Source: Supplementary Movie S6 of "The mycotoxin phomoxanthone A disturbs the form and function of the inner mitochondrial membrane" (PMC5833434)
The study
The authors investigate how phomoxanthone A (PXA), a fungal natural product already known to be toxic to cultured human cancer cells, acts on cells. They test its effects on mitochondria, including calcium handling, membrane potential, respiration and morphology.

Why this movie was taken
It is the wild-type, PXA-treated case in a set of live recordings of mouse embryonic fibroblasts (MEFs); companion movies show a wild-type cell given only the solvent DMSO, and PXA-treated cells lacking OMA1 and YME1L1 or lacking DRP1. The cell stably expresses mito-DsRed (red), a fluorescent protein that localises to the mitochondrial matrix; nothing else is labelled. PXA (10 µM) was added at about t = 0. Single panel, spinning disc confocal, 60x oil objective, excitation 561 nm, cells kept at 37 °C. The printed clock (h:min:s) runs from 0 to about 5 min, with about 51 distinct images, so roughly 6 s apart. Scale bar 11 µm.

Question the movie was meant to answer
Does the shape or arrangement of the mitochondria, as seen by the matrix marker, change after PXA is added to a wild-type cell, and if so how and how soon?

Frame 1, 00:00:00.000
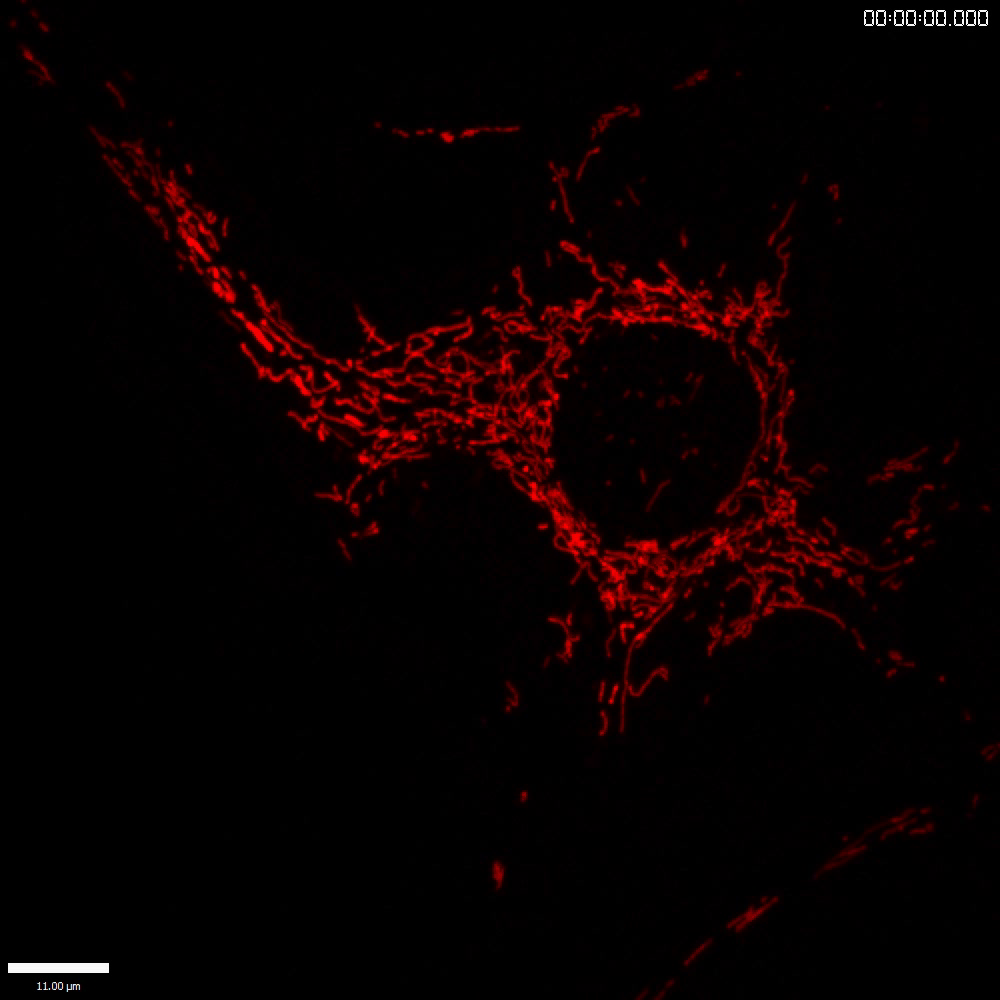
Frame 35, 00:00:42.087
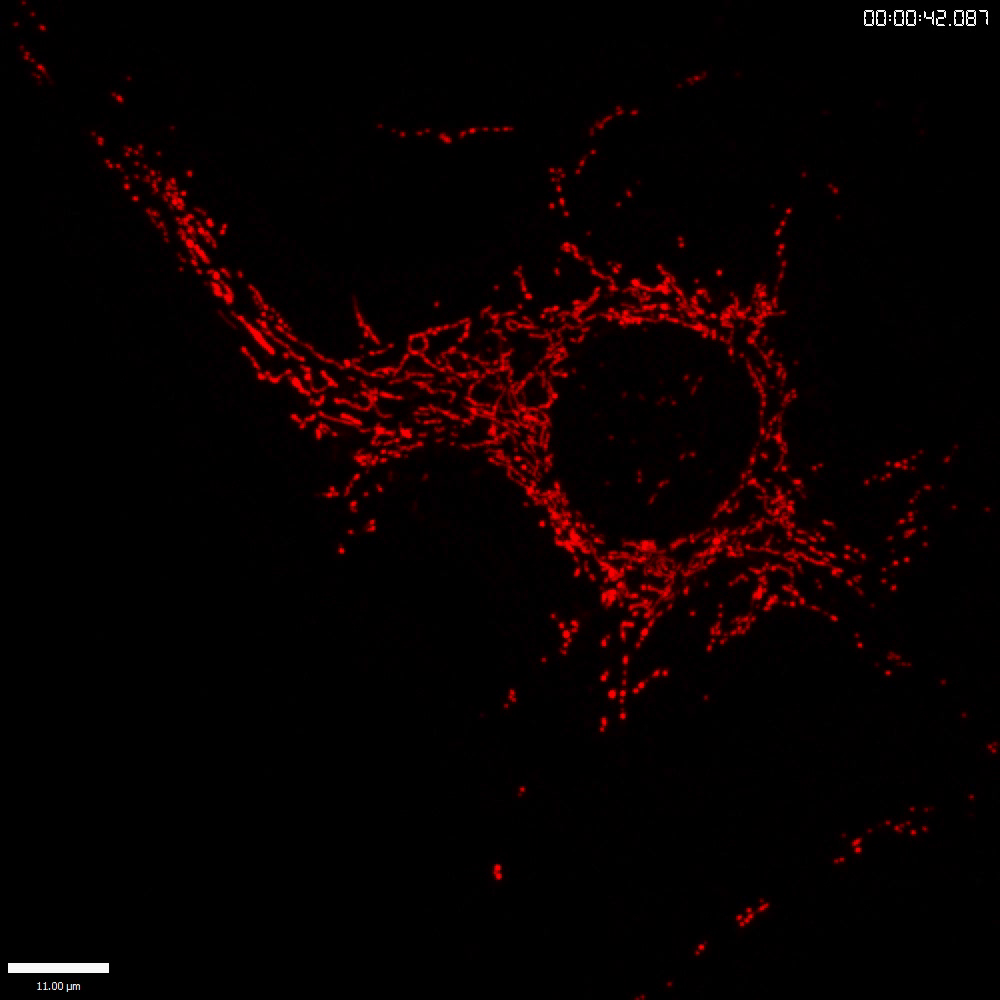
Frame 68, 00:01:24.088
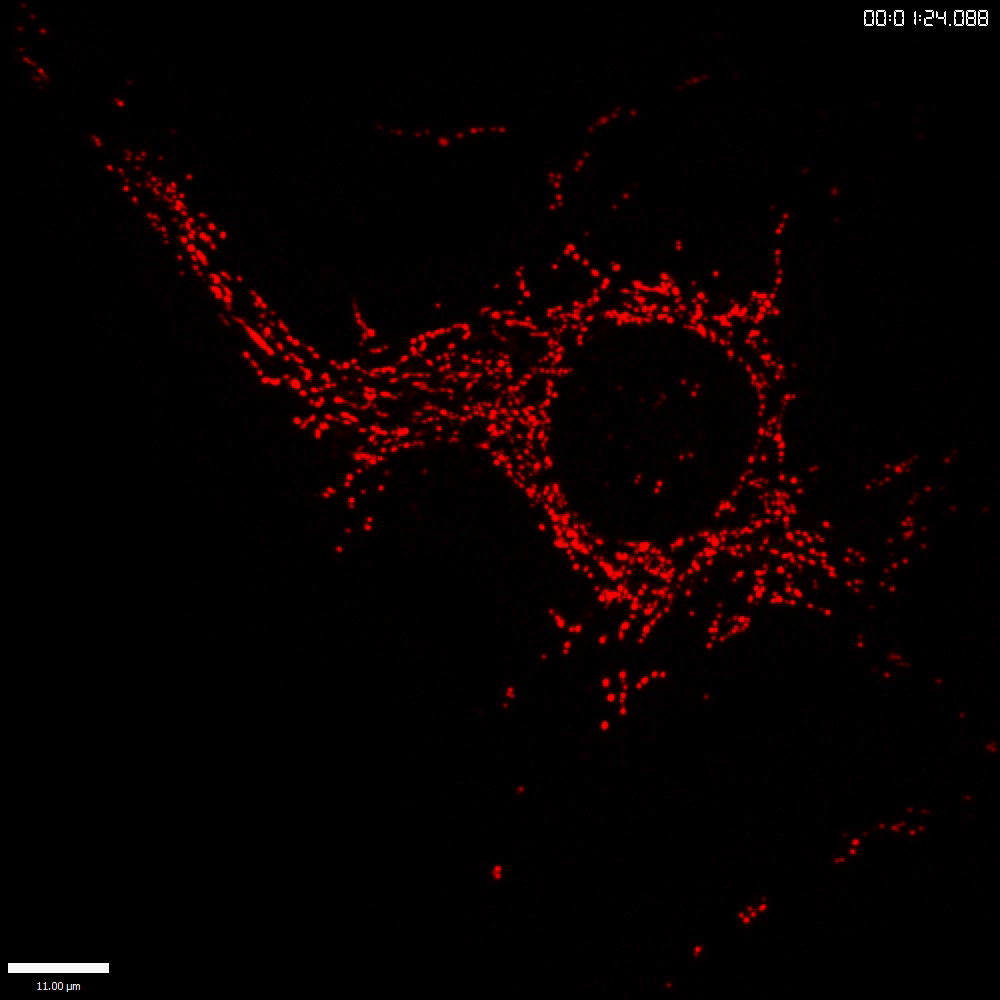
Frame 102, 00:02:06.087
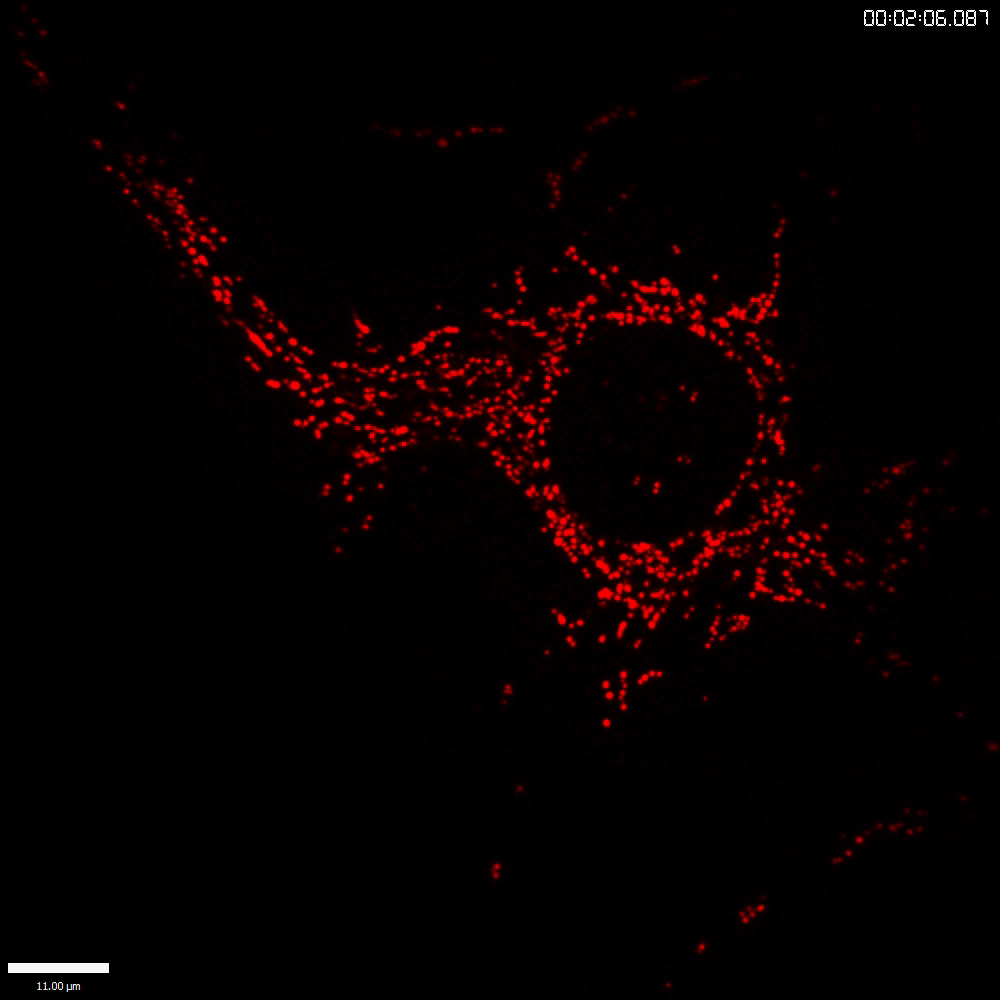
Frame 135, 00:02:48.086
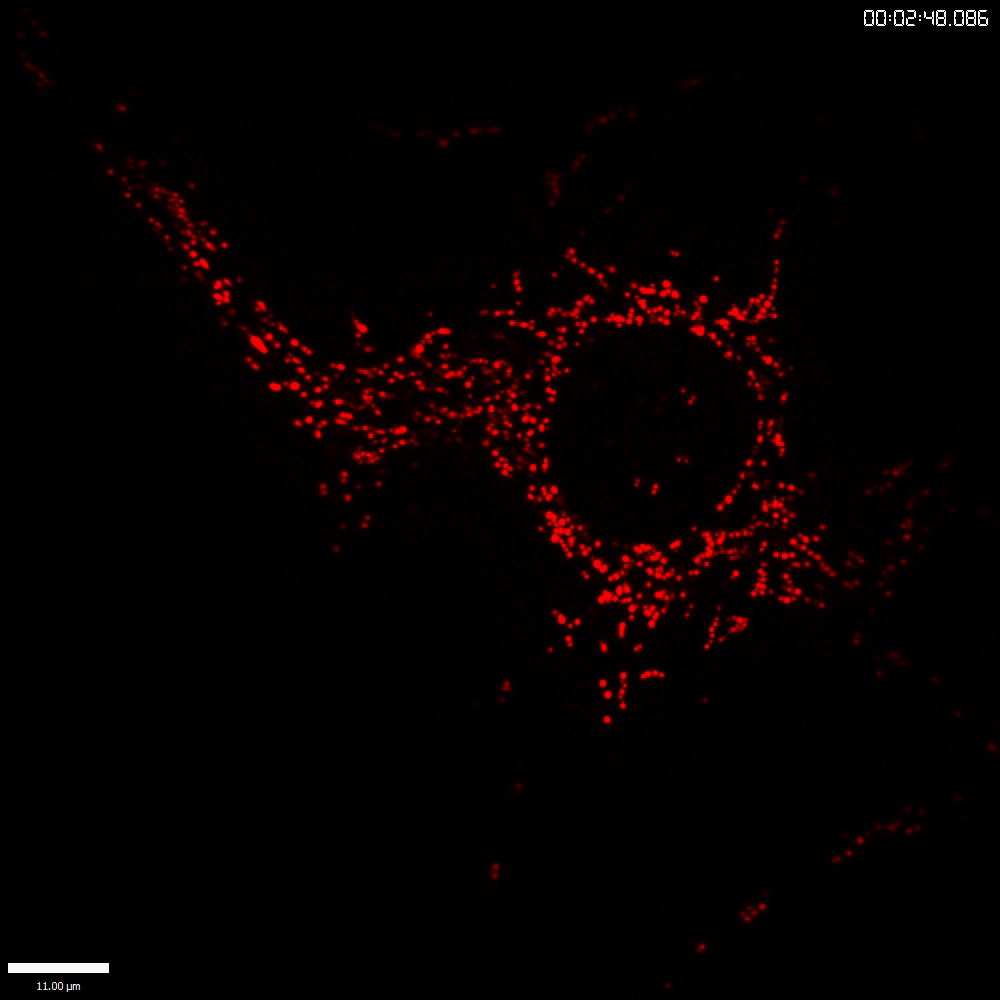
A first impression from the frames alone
Many constriction sites form almost together and in place, so the matrix pearls instead of being cut site by site. Seen: smooth mito-DsRed tubules become rows of round spots along their original courses, knobbly by about 12 s in the thinnest filaments and nearly everywhere by about 72 s, without the pieces moving apart. Established: ordinary DRP1 fission cuts at discrete sites, and calcium entry can constrict the inner compartment without DRP1. The notes record that a companion DRP1-lacking cell also beads. Inference: a tubule-wide change in inner-membrane tension, ion balance or matrix volume sets off a shape instability. If so, bead spacing should scale with starting tubule width, which fission machinery would not predict.

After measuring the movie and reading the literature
Drug-treated mitochondria bead gradually along their length
Within about a minute of adding the fungal toxin phomoxanthone A to one normal mouse cell, the inner contents of its thread-like mitochondria gathered into rows of beads in place, over tens of seconds and with dimmer threads first, and bead spacing showed no stable link to thread thickness.

Adding phomoxanthone A turns mitochondria from smooth threads into rows of beads in 3 of 3 PXA movies and 0 of 1 solvent movie. Each genotype is one movie, and the detailed timing comes from one wild-type cell. The test that would support the proposed mechanism, bead spacing following tubule width, came out negative at the resolution available. Faster imaging and outer-membrane, calcium or DNA markers are not in these movies.

What is seen in the wild-type cell is clear. Object count rises from 230 to 382 in 66 s and object length falls threefold. Brightness modulation along 42 tracked tubules climbs from 0.15 to 0.45 by 72 s, and the beads settle on the original courses. The solvent movie shows the same cell just before (r = 0.83 after a 5-pixel shift) and it stays tubular for five minutes, arguing against light damage and drift.

'Almost together' needs qualifying. Gaps reach half depth anywhere from 12 to 51 s, and each deepens over about 21 s (32 gaps). Dimmer tubules, perhaps the thinner ones, go first (rho 0.61, p 0.001, 25 tubules), but this did not repeat in the DRP1-null movie (rho 0.25, p 0.24). Gaps on one tubule are closer in time than chance (2.6 against 6.5 s, p 0.004), on only seven tubules; looser criteria weaken it (p 0.03), a cruder measure showed none (p 0.57), and DRP1-null support fades when doubtful tracks are removed.

Beads form in the DRP1-null movie, so DRP1 is not required there, though beading came some five minutes after the stated addition and was slower. A DRP1 contribution to speed in normal cells remains possible.

Spacing, about 1.3 µm, did not follow width (rho 0.13) and was unstable against intensity. Widths sit near the optical limit, so a shape instability is neither shown nor refuted. Fixed sites are not shown either: early and late profiles correlate at 0.23, but at 0.59 without drug.

The source paper already reports the core: matrix fragmentation within minutes without DRP1 or OPA1, the outer membrane still connected in DRP1-null cells, and a suggested inner-membrane retraction (Figs 7, 8, S6). Inner-compartment constriction without DRP1 and Rayleigh-Plateau-type pearling near 1 µm are known; uncoupler-treated mitochondria instead shorten. What remains new is modest: kinetics of a toxin-induced, pearling-like event in one cell with its own control. Its cause is untested.

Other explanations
1. DRP1 fission, site by site. Against: beads form in 1 of 1 DRP1-KO movie; gaps deepen gradually. For: in WT the outer membrane is also fragmented at 30 min (Fig 8b), so DRP1 could finish the job; DRP1-KO beads later and more slowly, so a DRP1 contribution to speed in WT is not excluded. As main cause: 7%.
2. Constriction at fixed sites (ER contacts, nucleoids, weak cristae). For: bead spacing does not follow width; initial and final profiles correlate at 0.23 against -0.04 shuffled. But in DMSO the same correlation is 0.59, so this may be just persistence of bright places and is weak support. Against: PXA releases rather than loads calcium in the paper. No marker. About 35%; can coexist with pearling.
3. Inner-membrane retraction after loss of contact-site tethering, the authors' speculation. Names a trigger, compatible with the main reading. About 45%, not exclusive; untested here.
4. Uncoupling alone. Against: in the paper CCCP did not fragment DRP1-KO mitochondria (Fig 8); published CCCP movies show shortening into spheroids. About 10%.
5. Light damage. Against: the same cell under DMSO, same interval and duration, did not bead; DRP1-KO stayed tubular for minutes before PXA. For: the WT cell had already been imaged for 5 min, so dose and drug are not fully separated. Under 5%.
6. Display, focus or bleaching artefact. WT signal fades (mean 9.6 to 4.7), but beading is complete by 72 s when it has dropped about 15%; DRP1-KO beads with no net fading. Under 3%.

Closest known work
PMC5833434 (source; opened) is nearest: same movies, DRP1-independent matrix fragmentation within minutes. Left as new: only the kinetics in one WT cell (in place, about 21 s per gap, dimmer tubules first) and the same-cell control.
PMC5472732 (CoMIC, 2017; opened in passages): nearest independent paper; inner-compartment constriction without DRP1, beads-on-a-string with DsRed-mito; there spontaneous, reversible, calcium/potassium-driven and at ER contacts in neurons.
PMC13627768 (2026 pearling review; opened in passages): summarises Sturm 2025 (Rayleigh-Plateau-type pearling) and Landoni 2026 (reversible pearling, about 1 µm spacing). Same: rapid semi-periodic beading, similar spacing. Differs: often reversible; here no reversal seen in 5 min. The passages returned did not mention phomoxanthone. The two primary papers were not found and not read.
PMC5762872 (CCCP, 2018; opened in passages): tubules shorten to spheroids without fission, also in Drp1-KO MEFs; a different route.
PMC11853634 (light-induced pearl-necklace; opened in passages): look-alike artefact with red dyes when fission is reduced; argued against in WT by the same-cell DMSO control.

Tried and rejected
AGAINST the reading: spacing has no stable relation to width or intensity; one strict WT filter gave rho 0.51, p 0.018, but looser criteria did not and DRP1-KO runs ranged from -0.12 to -0.46, none significant on intensity per length, so it is not claimed. Dim-first absent in DRP1-KO (rho -0.06 to 0.47, none significant). Crude onset test found no within-tubule synchrony (p 0.57). No trend with distance from the nucleus; a weak x trend (rho -0.35, p 0.08). Loose gap criteria also find 12 gaps in 61 DMSO tracks, and the crude onset test 37 new shallow gaps in DMSO. Initial-final correlation is higher in DMSO (0.59) than in PXA (0.23), so it does not show pre-marked sites. DRP1-KO kymographs show whole-line steps that look like tracking slips: with strict gap criteria, removing them moved p from 0.0003 to 0.007 to 0.20 (3 tubules left); with loose criteria it stayed at p 0.04 (5 tubules), then 0.065 (3 tubules). Several thresholds were tried without multiple-test correction. TV-L1 tracking gave no output and was replaced. OMA1-YME1L1-DKO was measured only as a population because mitochondria move between views.

